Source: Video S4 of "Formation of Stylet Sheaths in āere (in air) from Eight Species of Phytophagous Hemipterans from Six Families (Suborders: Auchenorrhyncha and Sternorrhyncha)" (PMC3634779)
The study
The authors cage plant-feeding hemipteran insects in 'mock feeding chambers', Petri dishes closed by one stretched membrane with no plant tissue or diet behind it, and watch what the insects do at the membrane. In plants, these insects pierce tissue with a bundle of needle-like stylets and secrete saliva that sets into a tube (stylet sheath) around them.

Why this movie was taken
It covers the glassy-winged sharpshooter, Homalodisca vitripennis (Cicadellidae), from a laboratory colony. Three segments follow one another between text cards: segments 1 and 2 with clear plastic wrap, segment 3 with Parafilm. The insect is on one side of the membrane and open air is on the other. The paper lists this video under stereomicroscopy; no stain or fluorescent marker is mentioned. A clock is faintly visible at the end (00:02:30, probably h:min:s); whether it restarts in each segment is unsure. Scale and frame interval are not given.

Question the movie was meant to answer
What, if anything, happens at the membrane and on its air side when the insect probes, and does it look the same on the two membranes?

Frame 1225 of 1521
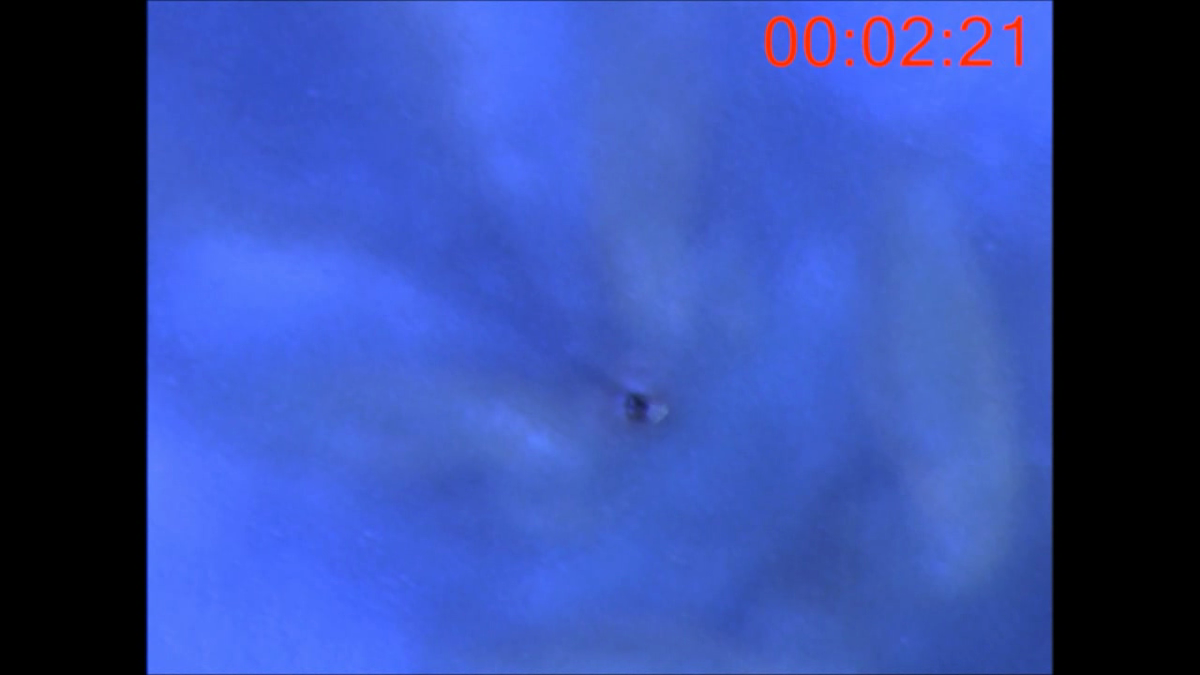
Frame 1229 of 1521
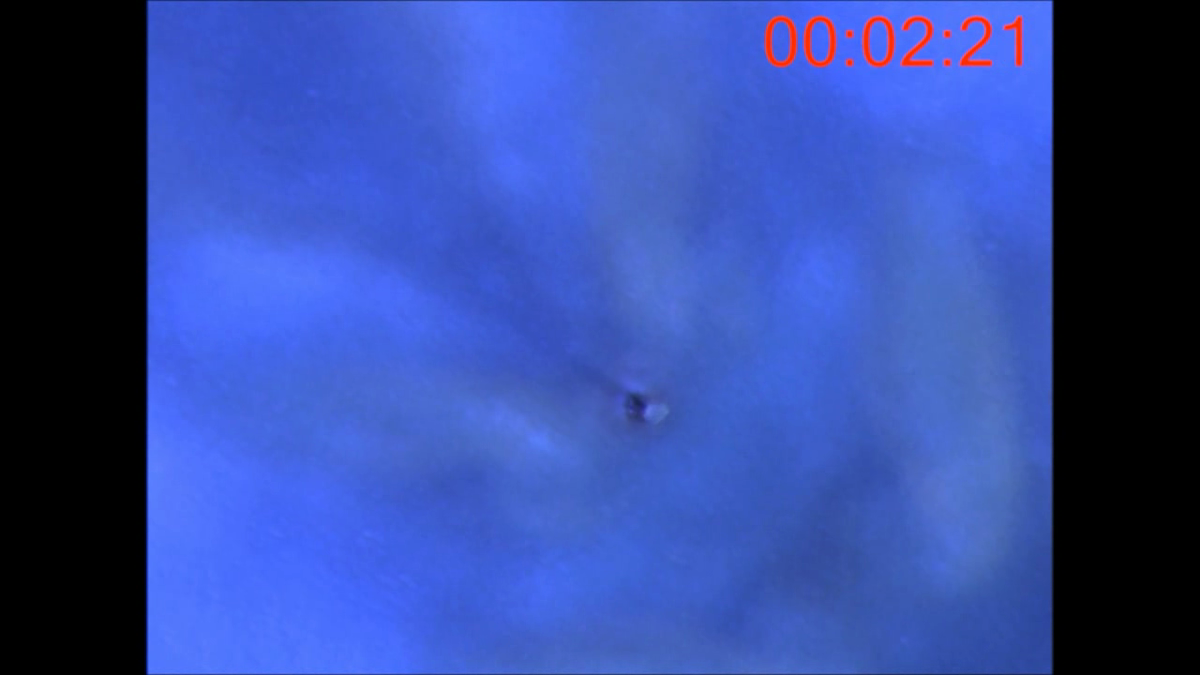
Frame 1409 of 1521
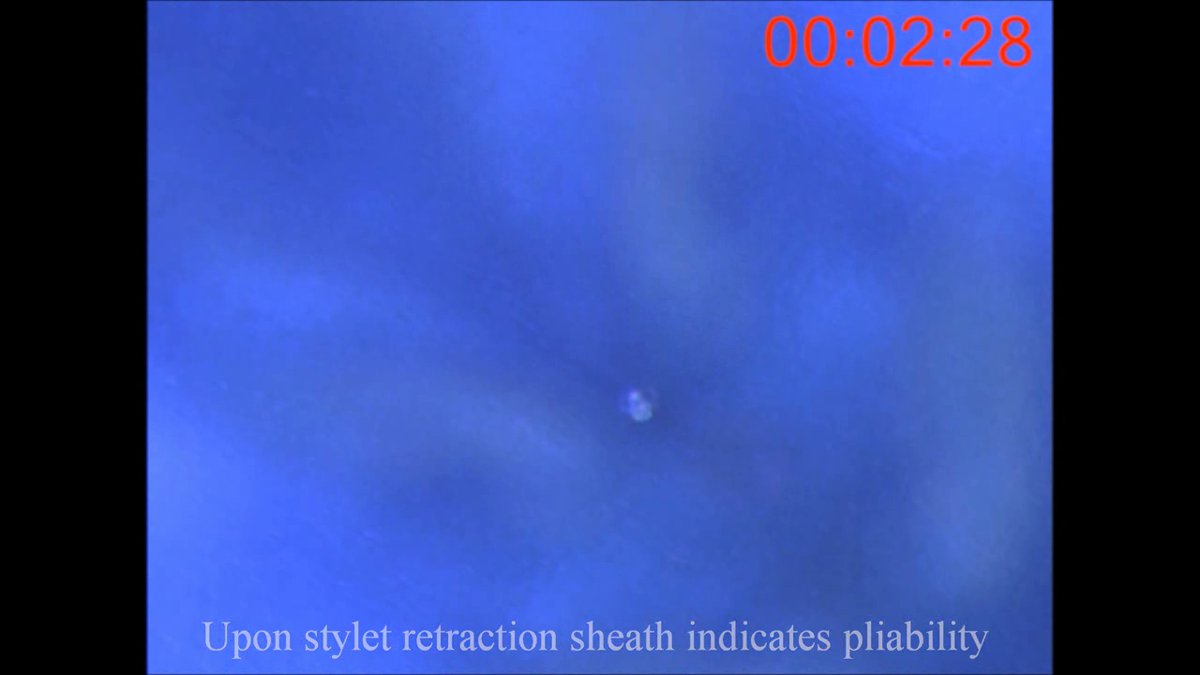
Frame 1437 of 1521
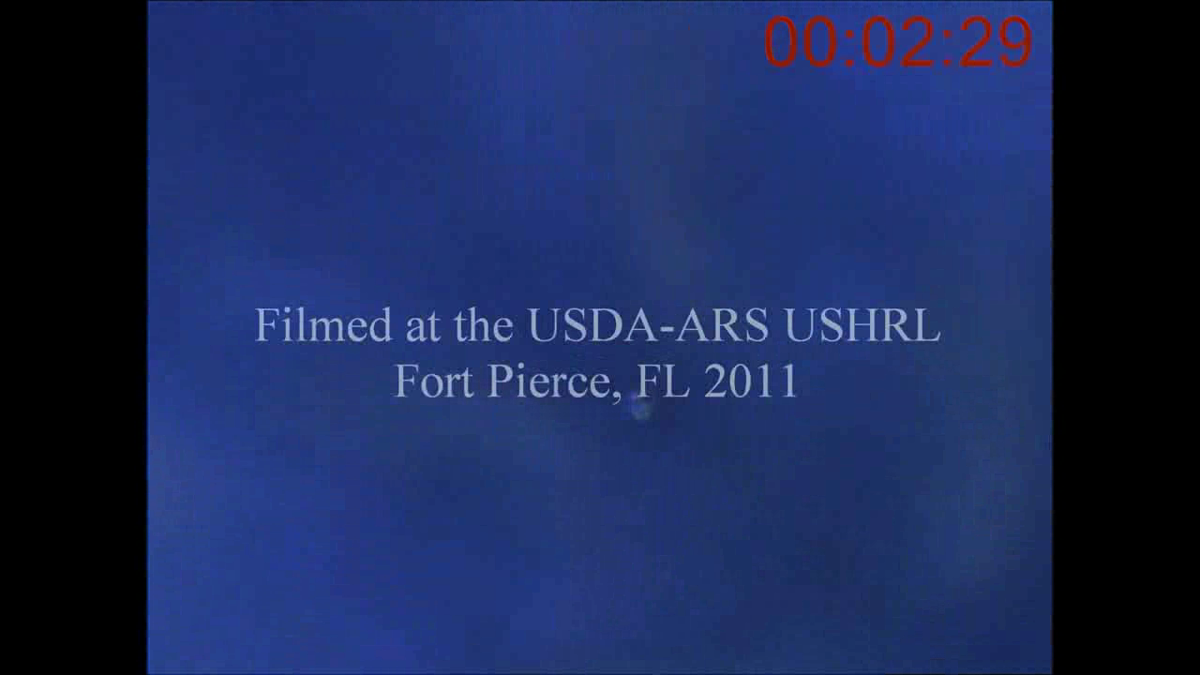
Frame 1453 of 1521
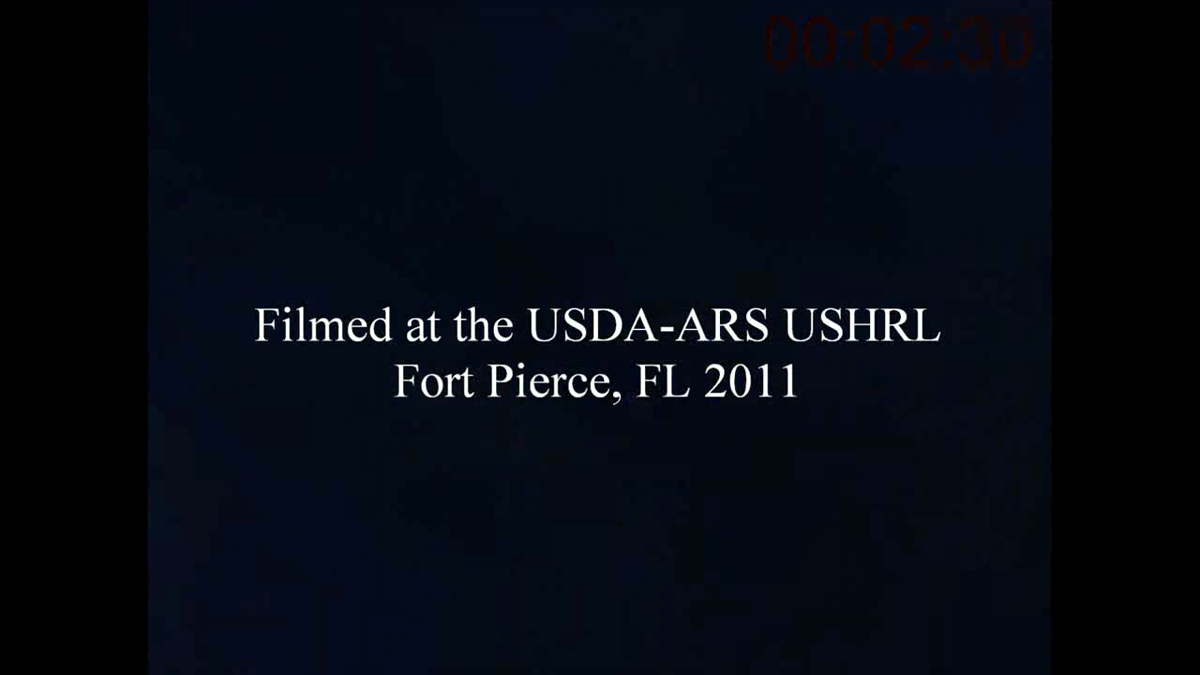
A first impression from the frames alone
Base-anchored sheath is drawn out as the labium leaves, then swings back into a stable beaded form. Seen: a pale lump beside the dark tip (1225-1229) becomes a longer body lying along the labium's line when the tip clears the site (1247). By 1288 it is compact and steeper, with two bright beads that persist to 1411. Known: gel saliva hardens around the stylets. Inference: the retracting stylets drag a flexible sheath, which rebounds while its base stays bonded. Persisting beads argue against fluid retraction. This is the only moment in the movie where the deposit's mechanics can be read. Elastic recoil, surface tension and tilt of the film are not yet separated.

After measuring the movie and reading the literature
Soft saliva sheath settles after the insect leaves
In the one filmed case, when a sharpshooter pulled its mouthparts out of Parafilm, the free end of the saliva sheath it left behind moved outward and then came back within about a second to a new, more compact position while its base stayed put, which the authors' own caption already calls sheath pliability.

What cannot be tested comes first. There is one sharpshooter withdrawal on Parafilm (1 of 1), one viewing direction, no scale and no known sheath age. Cause and driving force are therefore inferred.

The motion itself is real. A small lobed saliva deposit sits on the air side. Its free end holds steady at 33 px from the base bead, moves out to about 46 px while the dark mouthpart tip fades from view (1225-1237), then returns to 23 px by about 1276 and stays there. From 1234, when the base is uncovered, the base bead stays within about half a pixel. Film north, west and east of the site stays within 0.7 px; the southern patch is weaker and failed once. Focus is steady. Drift, refocus and bulk film movement are not the explanation; tilt limited to the puncture is untested.

The first reader's account is partly right. The deposit is anchored once visible, and its lobes persist. But it does not return to where it began: it ends shorter and steeper. 'Drawn out' is unproven, because the base was hidden and stylets are never resolved. Nor can rotation toward the camera be told from shortening. A glint in a round end lobe suggests turning, and a rotating-rod curve fits best from frame 1240. From 1234 or 1237, however, delayed exponential and logistic curves fit better, and the free rotation fit needs an awkward start angle beyond 90 degrees. Area falls 30% and brightness dips 11% before recovering, which leaves some room for shortening. Elastic and capillary drives remain unseparated.

Elsewhere, 0 of 5 opened movies show the effect. Two of two trackable aphid withdrawals show no shortening, but their apparent angle shifts by about 12-13 degrees as the labium uncovers them, and they are only about 10 px long. The psyllid departure is blurred. In the plastic-wrap sharpshooter segment the withdrawal is out of focus, so I cannot confirm the authors' membrane difference.

The authors already report the event. The caption on these frames reads 'Upon stylet retraction sheath indicates pliability', and the Results suggest a 'difference in rigidity upon sheath retraction' between membranes. Figure 4 and Figure S1, the two figures with this species, show lobed sheaths and open flanges. Gel saliva that sets into separate pearls is known from aphids. What is left as new is a measured path and duration for a single soft sheath: ordinary, real, and in the source paper.

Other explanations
(a) Shortening or collapse of a stretched hollow sheath, 15%: for, area -30%, reach halved, brightness dip of 11% at 1264; against, lobes stay separate, glint and outline change as if turned. Not excluded.
(b) Mainly capillary or viscous retraction, 9%: for, monotonic and overdamped; against, lobes do not merge and shape is stable to 1411. May contribute in any case.
(c) Local film tilt or dimple relaxing, 4%: for, labium presses the film until about 1234; against, film next to the site and base bead hold within 0.7-0.8 px while the free end moves over 20 px. Tilt confined to the puncture, or pure tilt without lateral shift, is not tested.
(d) Stylets still moving the sheath during the return, 2%, though plausible for 1234-1240: a pale spot, probably the labial tip, is about 110 px away at 1243; its identity is inferred.
(e) Drift, refocus or splice: under 1%.

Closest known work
Nearest: PMC3634779, the source paper (opened, read in parts): the same event, captioned as pliability and discussed as a membrane difference in rigidity. Left as new: only the numbers for one event (fixed base, out 33 to 46 px, back to 23 px, under about 1 s).
PMC3462764 (opened, matching passages): aphid gel saliva on Parafilm sets as a pearl necklace by oxygen-dependent hardening, pearls merging when hardening is slow; in diet, no withdrawal mechanics in those passages.
PMC5156713 (opened, matching passages): review of sheath hardening, cites the in-air work; no recoil in those passages.
PMC3061605 (not opened, abstract in search results): H. vitripennis saliva on container surfaces.

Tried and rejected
Drift and refocus: rejected. Far-right texture patch: spurious before 1243, frozen by compression after; discarded. South patch at 1243: failed match. Plain exponential from 1234-1240: poor. Time course as a test of elastic against viscous or capillary drive: not decisive, since ranking changes with start frame. My first claim that rotation clearly fits best is withdrawn: it was compared only with a plain exponential. My first claim that aphid deposits do not swing is narrowed: they do not shorten, but their blob angle changes by about 12-13 degrees with uncovering. 'Brightness does not fall' is corrected to a transient 11% dip. A check masks at 1237-1240 split the body, replaced by a check. Distal-lobe window centroid not used (moving glints); its late 2 px creep is too small to interpret. Plastic-wrap segment 2: not a usable matched control.

